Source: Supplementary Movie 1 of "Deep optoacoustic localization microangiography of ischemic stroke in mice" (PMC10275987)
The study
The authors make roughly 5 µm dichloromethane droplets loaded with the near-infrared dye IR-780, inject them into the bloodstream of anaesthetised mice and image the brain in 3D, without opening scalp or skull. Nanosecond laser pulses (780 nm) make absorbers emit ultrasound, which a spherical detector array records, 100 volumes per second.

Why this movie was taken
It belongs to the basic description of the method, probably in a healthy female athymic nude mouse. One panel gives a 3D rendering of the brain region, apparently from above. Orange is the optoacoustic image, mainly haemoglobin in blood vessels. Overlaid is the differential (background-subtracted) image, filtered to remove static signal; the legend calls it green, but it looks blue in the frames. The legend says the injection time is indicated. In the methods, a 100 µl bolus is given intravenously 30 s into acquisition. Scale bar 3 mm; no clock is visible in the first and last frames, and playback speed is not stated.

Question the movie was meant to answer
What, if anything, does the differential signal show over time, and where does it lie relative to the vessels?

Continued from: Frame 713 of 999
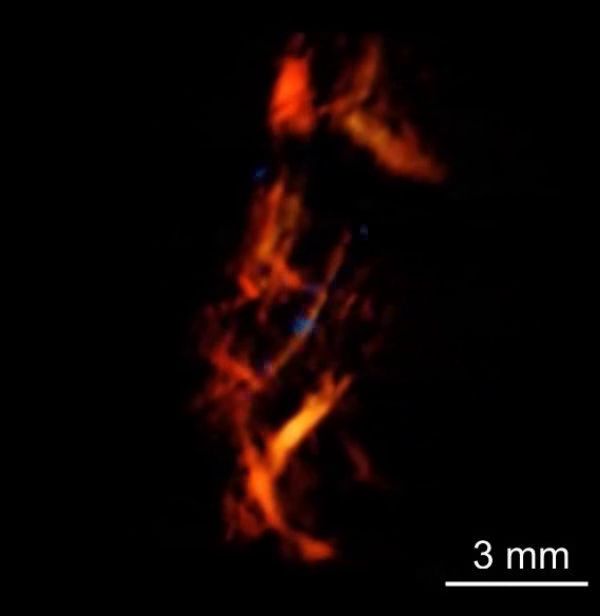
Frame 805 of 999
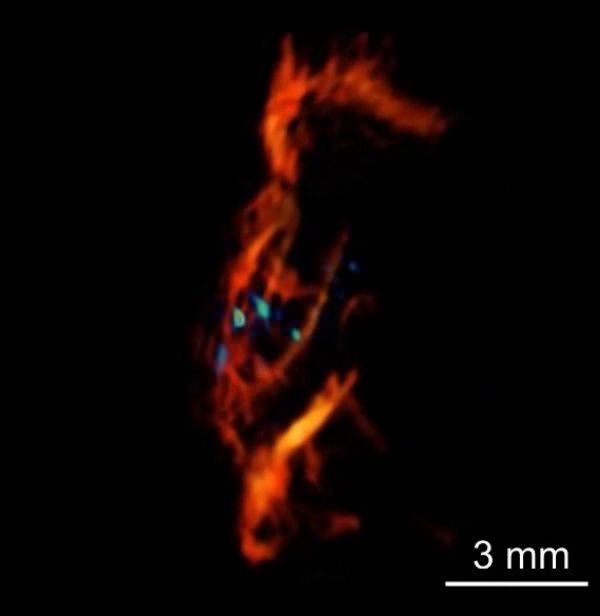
The brain leaves its lull after a few more near-empty moments, and IR-780 droplets then keep arriving, though their number varies. A row of about five small sources spans some 1.5 mm alongside the rostral half of the slender vessel, in the midline, where haemoglobin shows no vessel. Several droplets are probably following one unresolved, roughly parallel vessel, perhaps a companion of the slender one, and weaker sources return to this strip later.

From that region a droplet can be followed for about 3 mm: it climbs from deep in the midline to the surface, turns laterally over the rostral cortex of the hemisphere opposite the thin outer vessel, and sinks there. This is the most complete view yet of supply from a deep midline artery to the cortex. On the other side, strong droplets repeatedly cross the surface outward and then dim in place or sink. Farther rostrally, one instead moves about 1.2 mm medially toward the midline, as venous drainage would.

The interval ends with strong sources that seem to lie between the rostral segment and slender vessel. In depth they are at or approaching the cortical surface of both hemispheres, with another elongated along the thin outer vessel, probably confined by it. The far rostral vessels now appear to touch the rostral segment, but the turning view can explain this.

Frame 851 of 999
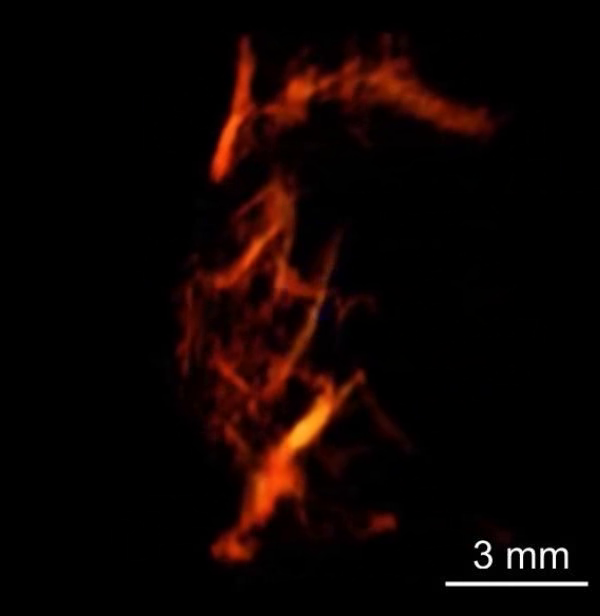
The brain keeps receiving IR-780 droplets in short bursts separated by near-silence. The strong group clears early as its members sink or run on; one on the thin outer vessel bends medially and slows about 0.5 mm farther on. Then almost no signal remains before the next burst.

That burst contains the best evidence yet for how the slender vessel's blood is distributed. A source moves caudally along or just above the slender vessel, leaves its caudal end, rises to the surface and runs laterally and caudally over the cortex in the hemisphere of the thin outer vessel. It covers about 4 mm over eight views, slowing and dimming at the end. Caudal flow in the slender vessel followed by a surface branch is what an azygos anterior cerebral artery feeding the medial cortex should give. Shortly after, another bright source leaves the slender vessel laterally toward the other hemisphere.

Near the slender vessel's crossing with the side branch, sources light, clear and light again, probably from successive droplets at the place where branches climb toward the surface. Faint points also return to the strip alongside the slender vessel, supporting an unresolved parallel route. The burst fades to a trace beside the slender vessel. As the view turns, a gap reopens between the far rostral vessels and the rostral segment, so their contact was overlap.

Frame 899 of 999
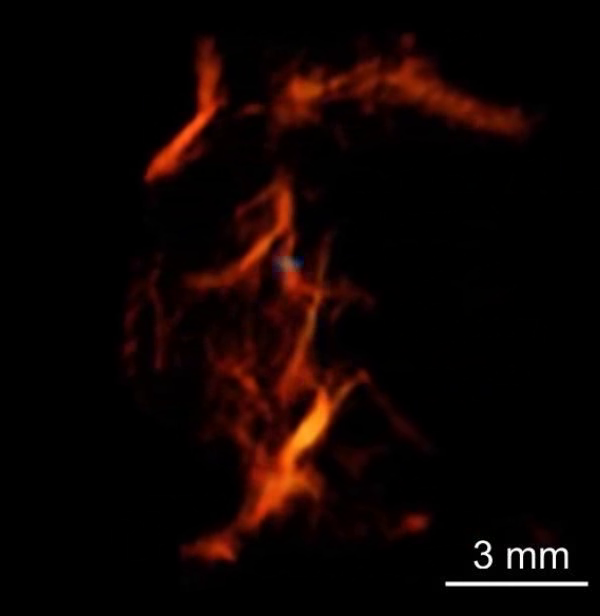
IR-780 droplets keep reaching the brain in brief arrivals, with a few near-silent moments. A source lights where the side branch crosses the slender vessel, with a fainter one farther caudally. A strong source then moves about 0.9 mm caudally along the slender vessel between successive views and rises to the surface near its caudal end. This supports the caudal arterial flow already suggested there. Other bright sources at that end are elongated across the vessel, so they may be two neighbouring droplets or one entering a branch.

After the lull, two sources align along the outer network's caudal end, probably droplets sharing one vessel and moving caudally. A weak source runs laterally over the cortex of the opposite hemisphere. In the hemisphere of the outer vessel, a compact source moves outward from near the midline, turns rostrally and sinks about 0.6 mm over four views, following a surface route used before; the broader source that ends the interval on the link between rostral segment and side branch is a separate arrival.

As the view turns, the outer network separates into at least two thin, roughly parallel vessels, so droplets I assigned to one outer vessel may have used different ones.

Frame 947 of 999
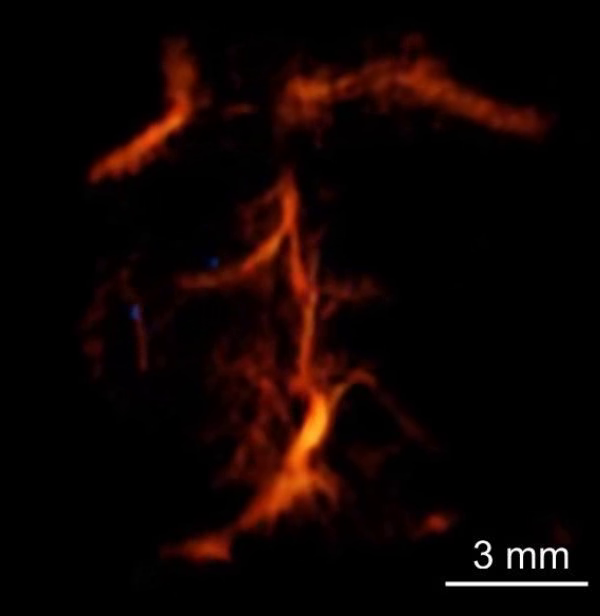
IR-780 droplets keep reaching the brain in scattered arrivals, falling to none for a moment near the end and closing with two weak ones. At first several sit together along the outer network while others mark the slender vessel and the opposite cortex, so separate territories receive droplets at once. Blood carries many of them in vessels too fine or deep for haemoglobin contrast.

On the thin outer vessel one source runs about 1.3 mm caudally over five views, the same direction as every well-followed droplet there. Sources that appear more rostrally on it at about the same time are therefore best read as later arrivals, not rostral flow. In the opposite hemisphere, a bright source runs laterally and rostrally from the slender vessel's caudal end for about 1.7 mm, then turns deeper and dims, as an artery feeding the cortex would carry it. At the same time, on that hemisphere's side branch, a source moves about 1 mm medially toward the rostral segment. That opposite direction suits a cortical vein draining to a midline sinus.

As the view turns, the rostral segment, slender vessel and thick segment line up again into an apparently continuous midline, probably through overlap. The thick segment again shows no droplet at its own depth.

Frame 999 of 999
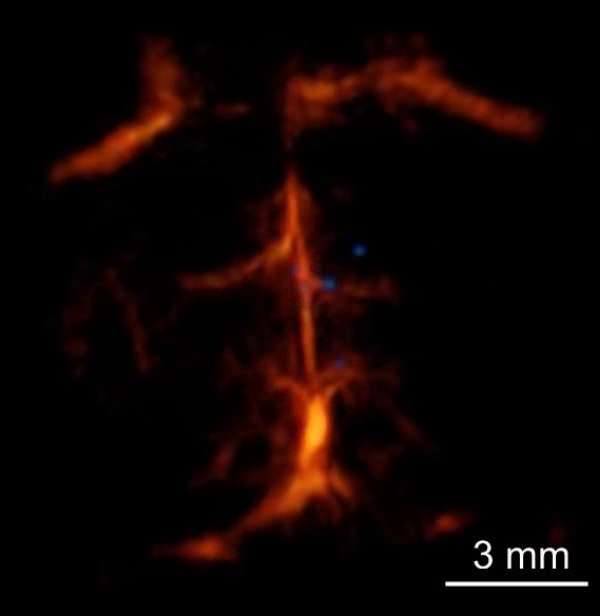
IR-780 droplets are still entering the brain circulation as the movie ends, in sparse, changing arrivals. The main one leaves the midline above the slender vessel as a very bright source, crosses the cortical surface outward and rostrally in the hemisphere of the thin outer vessel, and then sinks as it dims, about 2.8 mm in all over seven views. It ends where the projection shows the side branch, so the strong source there is not a droplet moving medially along that branch; the faint earlier one near the branch's tip was separate. A source that seems to linger beside the slender vessel is explained by successive droplets on this same surface route.

On the opposite side branch, a source moves about 1.7 mm medially toward the midline and is elongated along the branch, which suits a cortical vein draining inward. Rostral to it, a site lights again and moves deeper almost in place, probably droplets reaching one penetrating arteriole.

Throughout, the differential signal has appeared as brief points on and between haemoglobin-rich vessels, best explained by circulating droplets. The best-followed ones run caudally along the slender vessel and outward and inward into the cortex, with a few returning medially. The flanking branches look symmetrical again, but this is view-dependent and does not restore paired drainage. The fixed haemoglobin image cannot test for blockage.

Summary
Blood carries sparse, strongly absorbing IR-780 droplets through the mouse brain, where each can stand out as a moving point. No droplet signal appears at baseline (frames 1–19) or while the syringe marker is present (21–89), as expected if the bolus must first cross the heart and lungs. Single faint points appear from 129, the first droplet that can be followed from 203, and several at once from about 231. Bursts, the largest near 679, then alternate with lulls until 999. Unknown playback speed prevents conversion to seconds.

The view makes one full turn. The matched fixed projections (the study's second movie) show the same sources at the same frames and give their depth. They also show that the haemoglobin image is a fixed reference, so its steadiness says nothing about blood content or blockage.

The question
The differential signal is absent before and during the marked injection, then appears as brief, compact points. Many can be followed over four or more views, which does not happen when the frame order is shuffled, so circulating droplets are by far the best explanation. Most followed droplets come up from the deep midline, cross the cortical surface away from it, then slow, sink and dim (203–217, 231–247, 749–765, 971–983). This fits surface arteries feeding penetrating arterioles, which enter the cortex at right angles (PMC6026131). In the thin outer vessel flow is caudal (389–395, 909–917). A few droplets instead move medially along a side branch or the rostral cortex, as veins would (671–677, 715–723, 911–917, 963–969). Signal lies partly on haemoglobin-rich vessels such as the slender vessel, and often between them, in arteries too fine to resolve.

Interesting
The slender vessel is probably the azygos anterior cerebral artery, a main artery of the mouse brain (PMC9048085), not a sinus (moderate to high confidence). One droplet ran caudally along it and out over the cortex for about 4 mm (823–837), and caudal steps outnumber rostral ones nearly two to one; the rest may be mismatched droplets. If each frame were one 10 ms volume, its fastest steps would be about 40 mm/s, near the top of the 0–40 mm/s scale of the study's flow map, but the frame interval is not stated. An oxygen-saturation image of this vessel would test the identification.

No droplet appears at the depth of the thick caudal segment; those that seemed to touch it lie more than a millimetre above. It slopes toward the transverse channel, so it may be the great cerebral vein or straight sinus (moderate confidence). Retention in capillaries, dilution, fast flow or masking by haemoglobin could explain the absence (low confidence in any one). Unfiltered counts in arteries and veins would help.

Arrivals are about twice as variable as random ones would be (399, 589, 679). The lungs may release droplets unevenly (low confidence); comparing intravenous with carotid injection would test this. Sites that relight within about 0.2 mm (335–351, 399–447) are best explained by shared arterial routes (high confidence). Sources that seem to linger are mostly droplets slowing and sinking into the cortex, so a true capillary stall is not shown; two-photon imaging of labelled droplets could look for one.

